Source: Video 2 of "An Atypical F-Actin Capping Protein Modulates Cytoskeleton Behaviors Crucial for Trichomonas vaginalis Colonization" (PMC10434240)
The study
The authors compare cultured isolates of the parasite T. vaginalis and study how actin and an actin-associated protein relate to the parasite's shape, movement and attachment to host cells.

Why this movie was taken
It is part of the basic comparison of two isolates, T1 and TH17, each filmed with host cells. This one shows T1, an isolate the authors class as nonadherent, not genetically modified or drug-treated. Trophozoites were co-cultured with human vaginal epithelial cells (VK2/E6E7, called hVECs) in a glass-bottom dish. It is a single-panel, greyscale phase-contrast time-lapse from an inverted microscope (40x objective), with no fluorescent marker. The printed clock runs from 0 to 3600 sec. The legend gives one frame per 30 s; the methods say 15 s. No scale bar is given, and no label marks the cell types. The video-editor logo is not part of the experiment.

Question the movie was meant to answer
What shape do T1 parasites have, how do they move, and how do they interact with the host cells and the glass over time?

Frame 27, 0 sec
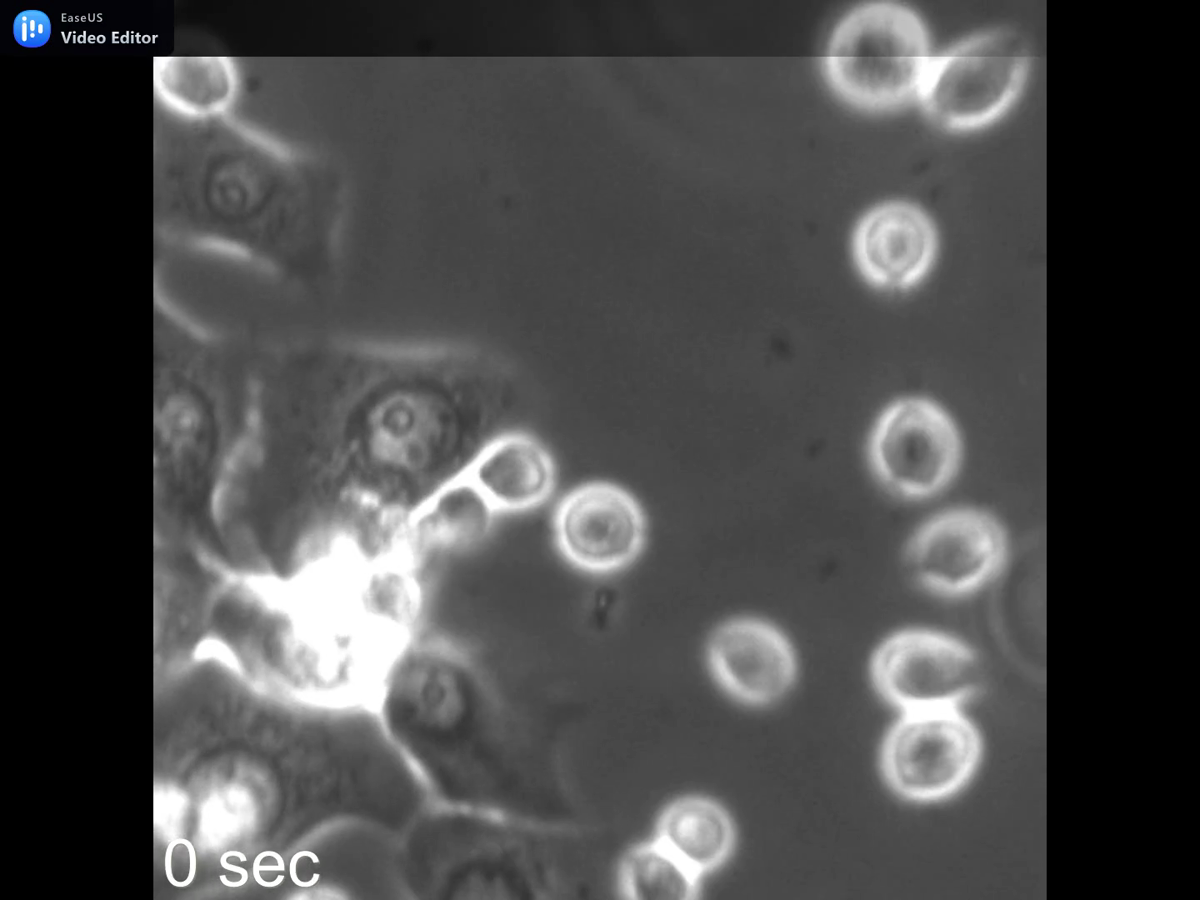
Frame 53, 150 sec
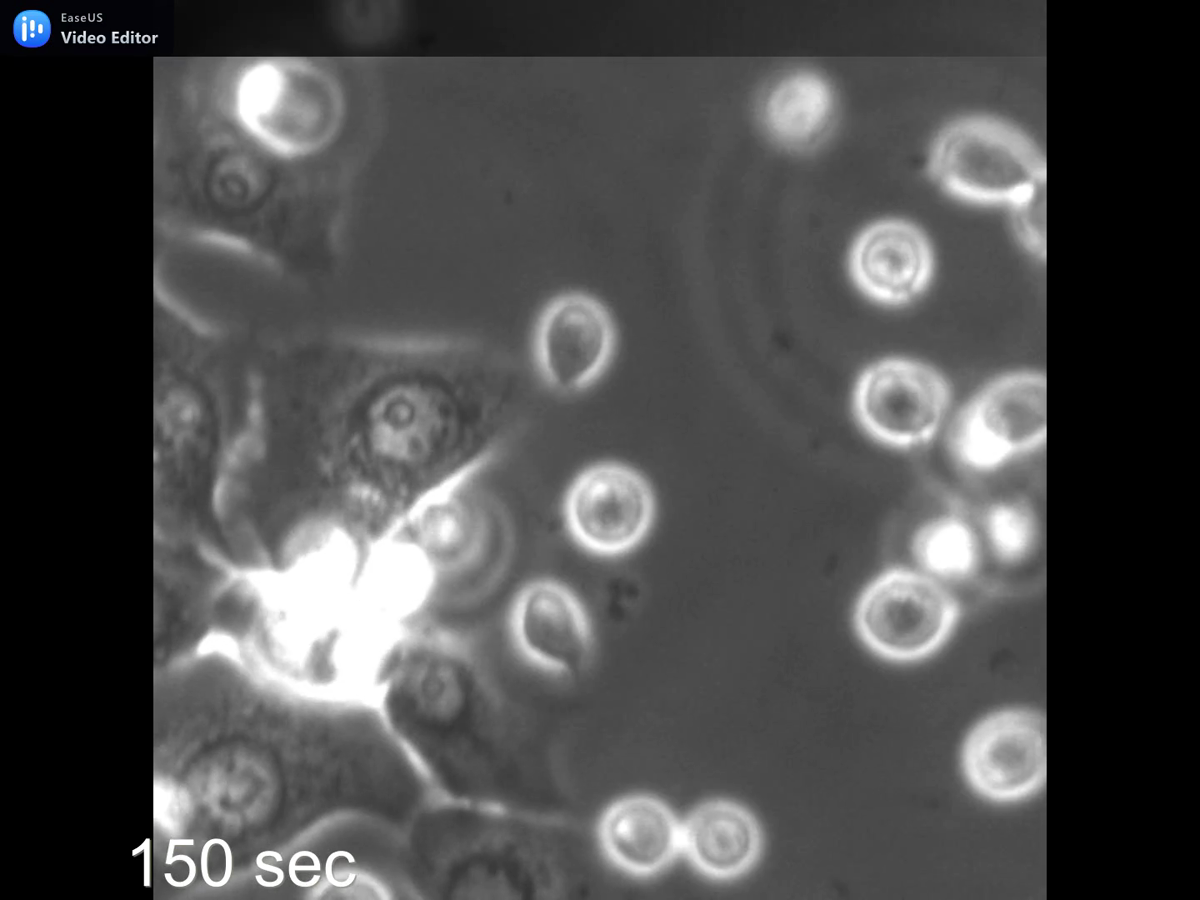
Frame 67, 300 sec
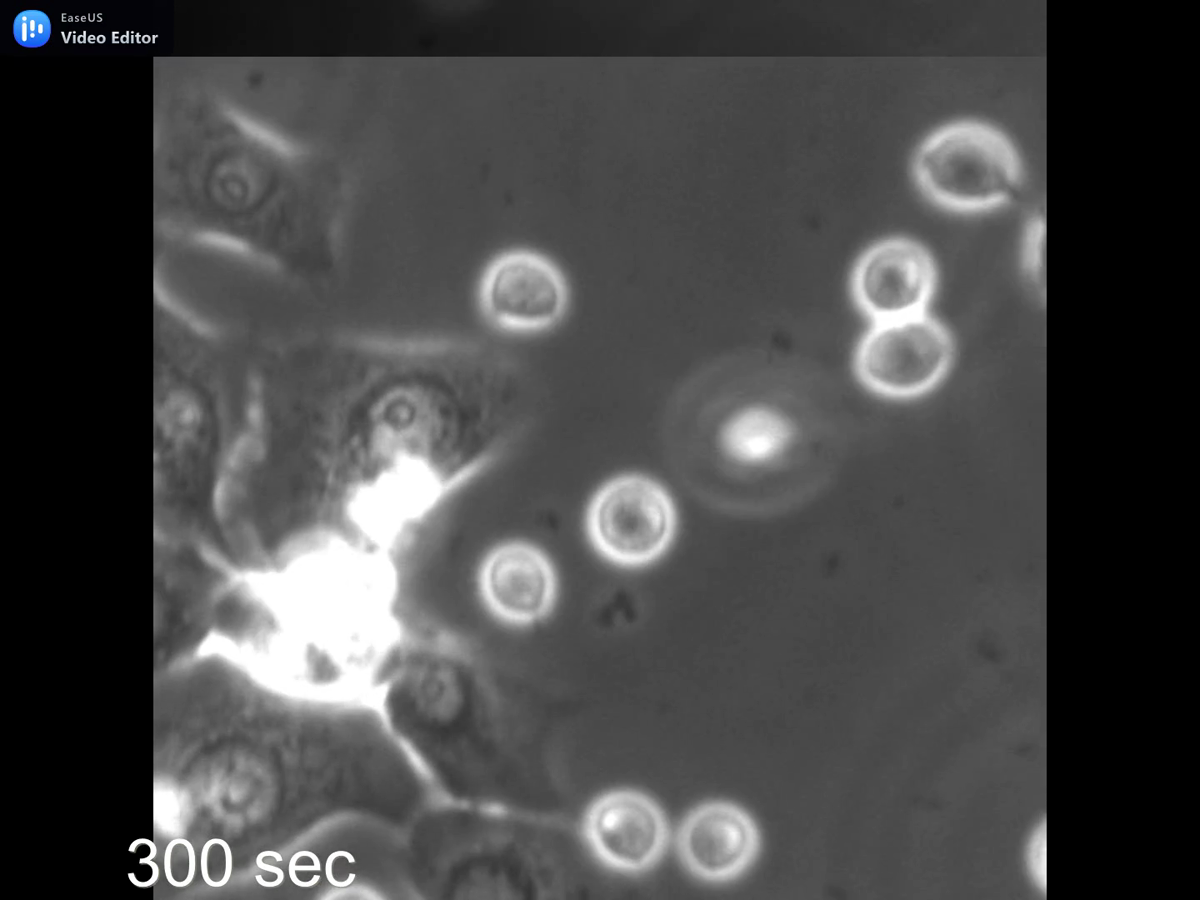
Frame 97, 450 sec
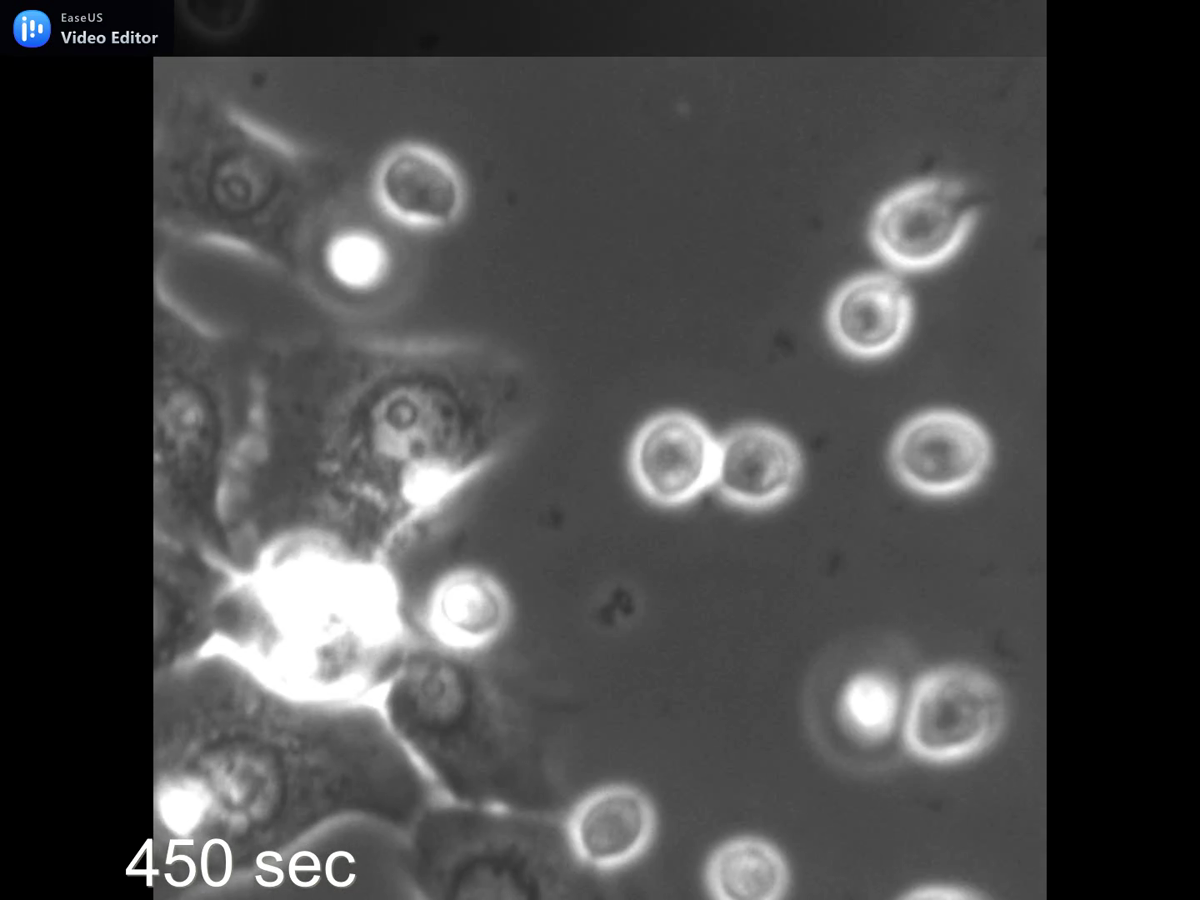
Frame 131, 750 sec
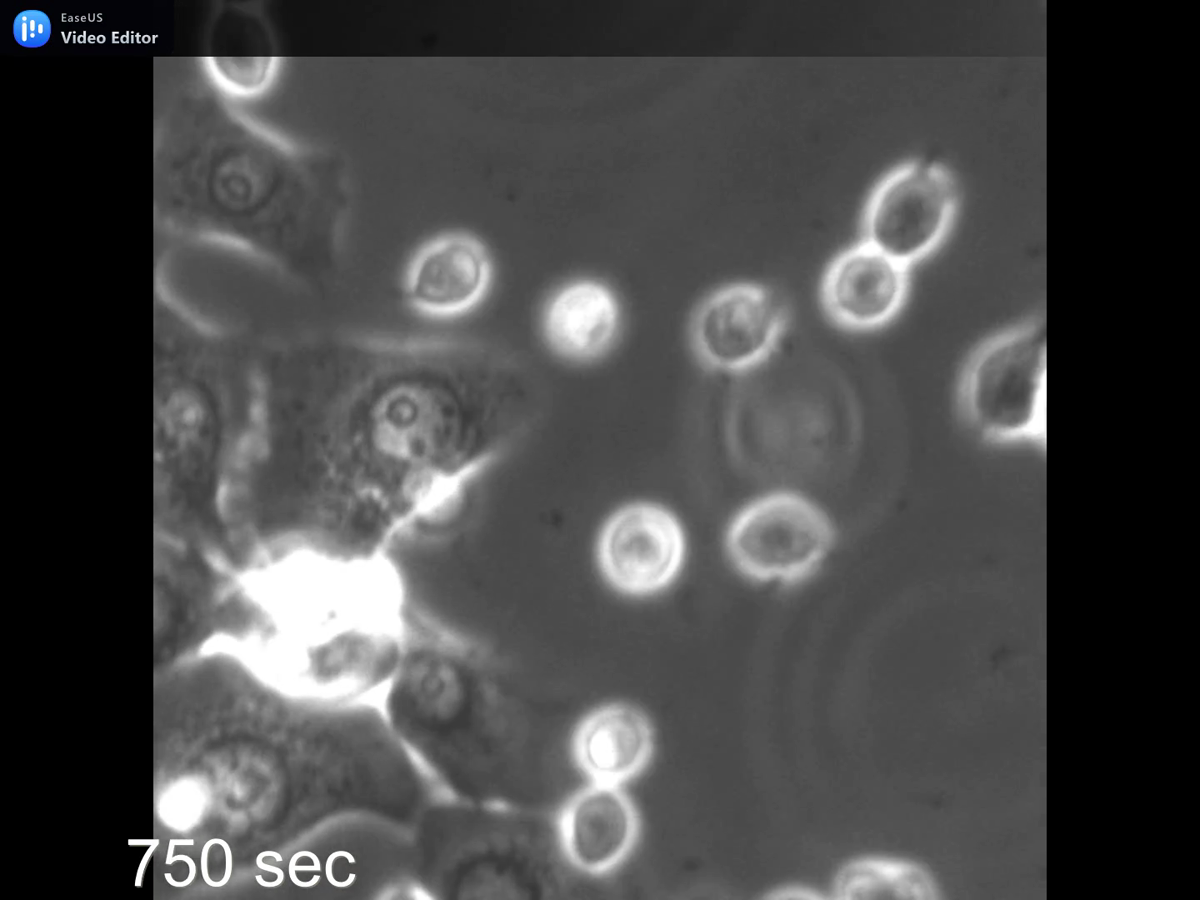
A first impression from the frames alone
A dark particle cluster on the glass disappears around the time a parasite sits on it: possible pick-up or ingestion. Seen: a small irregular group of two or three dark grains stays at one spot on the glass through frames 27, 35, 52, 67, 86, 97 and 103, changing outline slightly. At frame 120 a rounded parasite with an irregular, bright-patched interior lies almost exactly on that spot. At frames 131 and 137 the spot looks empty, although a neighbouring dark speck on the glass persists for the rest of the movie. Established: T. vaginalis can phagocytose bacteria and other particles. Inference: the parasite may have swept up, carried off or ingested the grains, which could be bacteria or debris. This would be a surface interaction by a rounded, unspread cell that the notes do not mention. The dark tufts seen later on cell edges (for example frame 137) could partly be such carried material and not flagella or axostyle.

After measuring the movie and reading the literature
One parasite displaces a grain clump on glass
In one event, a round Trichomonas cell ran over a clump of dark grains on the glass, the clump was gone in the next image, and similar grains then showed on the rim of that same cell before being lost from view; nothing shows that it ate them.

This rests on one event: one clump, one cell, one movie. The tests that would settle it (faster imaging, z-stacks, labelled particles) cannot be run on this file.

The disappearance is real. The file contains 110 distinct images about 30 s apart. A clump of two or three dark grains sits at about (620,607) up to image 107, having been nudged by cells earlier without leaving. At 107 a parasite is beside it; at 113 the parasite is on the spot and the clump is gone for good. Neighbouring specks move only a few pixels. Such loss is unusual: when cells covered five long-lived specks, the speck was seen again in 22 of 23 episodes, although those specks were chosen for lasting long.

The covering cell does not stay. It moves on, and dark bodies interrupt its rim in three of the next five images: 113, 123 and 127. At 127 two compact grains lie at its upper-left rim. Those places are empty in 113, 117 and 131, so they are not fixed specks. The best reading is that the parasite dislodged the clump and held it briefly on its outside.

Several measurements speak against firm carriage. Between 123 and 127 the cell moved 54 pixels but the upper rim body only 13, and the total shift from the clump's site is 57 pixels, less than one cell width. Rotation of the cell could explain this, but so could pushing and lagging behind. Images 117 and 131 show no grain. The dark area at 127 is much smaller than the free clump. Transient dark blobs are common, 30 in 25 images, so I no longer use the lone grain at 131 as evidence of release. The rim test across 331 isolated-cell images just misses the 127 cell and is weak.

Ingestion is not supported: no internal grain or engulfing movement is seen. Later uptake cannot be excluded, because the cell is bright and out of plane at 131. What holds the grains, and what they are, is untested.

The first reader's later near-stationary cell is another cell, and the dark rod at 137 belongs to a third.

The TH17 movie shows no pick-up. The source-paper passages, Figs 1 and 2 and the supplement text do not mention one; Fig S15C could not be displayed. Nearest is a review showing that this species binds and ingests particles. What remains is a single live example of an ordinary kind.

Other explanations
(1) Pushed or swept along by contact or flagellar flow without being held, about 20%: for, the small grain step against the large cell step and earlier nudging of the same clump; against, rim bodies appear at three different places on the moving cell. (2) Clump lost to suspension between images, rim bodies being this cell's own axostyle or flagella or other debris, about 10%: for, tufts on other cells (137, 197-207), dark rim material in 9 of 331 isolated-cell images, and 30 transient blobs; against, two compact grains on just this cell right after the loss. (3) Ingestion, about 4%: the species can do it, but no internal grain or engulfing is seen and the rim bodies are outside; later uptake cannot be excluded, as the cell is bright and out of plane at 131. (4) Drift, focus or splice, about 1%: static specks persist. Mere hiding under the cell is excluded: the exposed site is empty.

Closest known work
Nearest: PMC11285859 (opened at keyword passages), review: T. vaginalis binds and ingests bacteria, yeast and latex beads up to 4 micrometres, with yeast attached to flagella before uptake. Same: particles on the outside of the cell. Differs: fixed EM, uptake shown. Left as new: one live, low-rate example of a clump leaving glass with or beside a T1 cell. PMC9810166 (opened at keyword passages), same group and isolates: T1 swims with occasional contact of its axostyle with the slide; no debris pick-up in passages read. PMC4992151 (not opened, abstract opening only): Chlamydomonas displaces microparticles by rare close encounters and entrainment. PMC6299479 (opened by keyword, no match): T. vaginalis enzymes against bacteria.

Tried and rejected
Host-cell registration for drift failed because passing cells dominate; specks were used. First rim detector returned zero because the halo separates grains from cells, discarded. Ring test: 9 of 331 cell-images at or above 25 px, some of them static specks beside a cell; the 127 cell scored 24 and the 123 notch 0, so the test misses the very case seen by eye and is weak either way. The grain at (690,865) in image 131 was considered as the released clump but dropped as evidence, since 30 transient blobs appear in 25 images elsewhere. Possible repeats (197-207 tuft, 251-261 blob, 241-285 specks) do not show a free clump first and then its lifting. Internal grains after 131 could not be assessed.

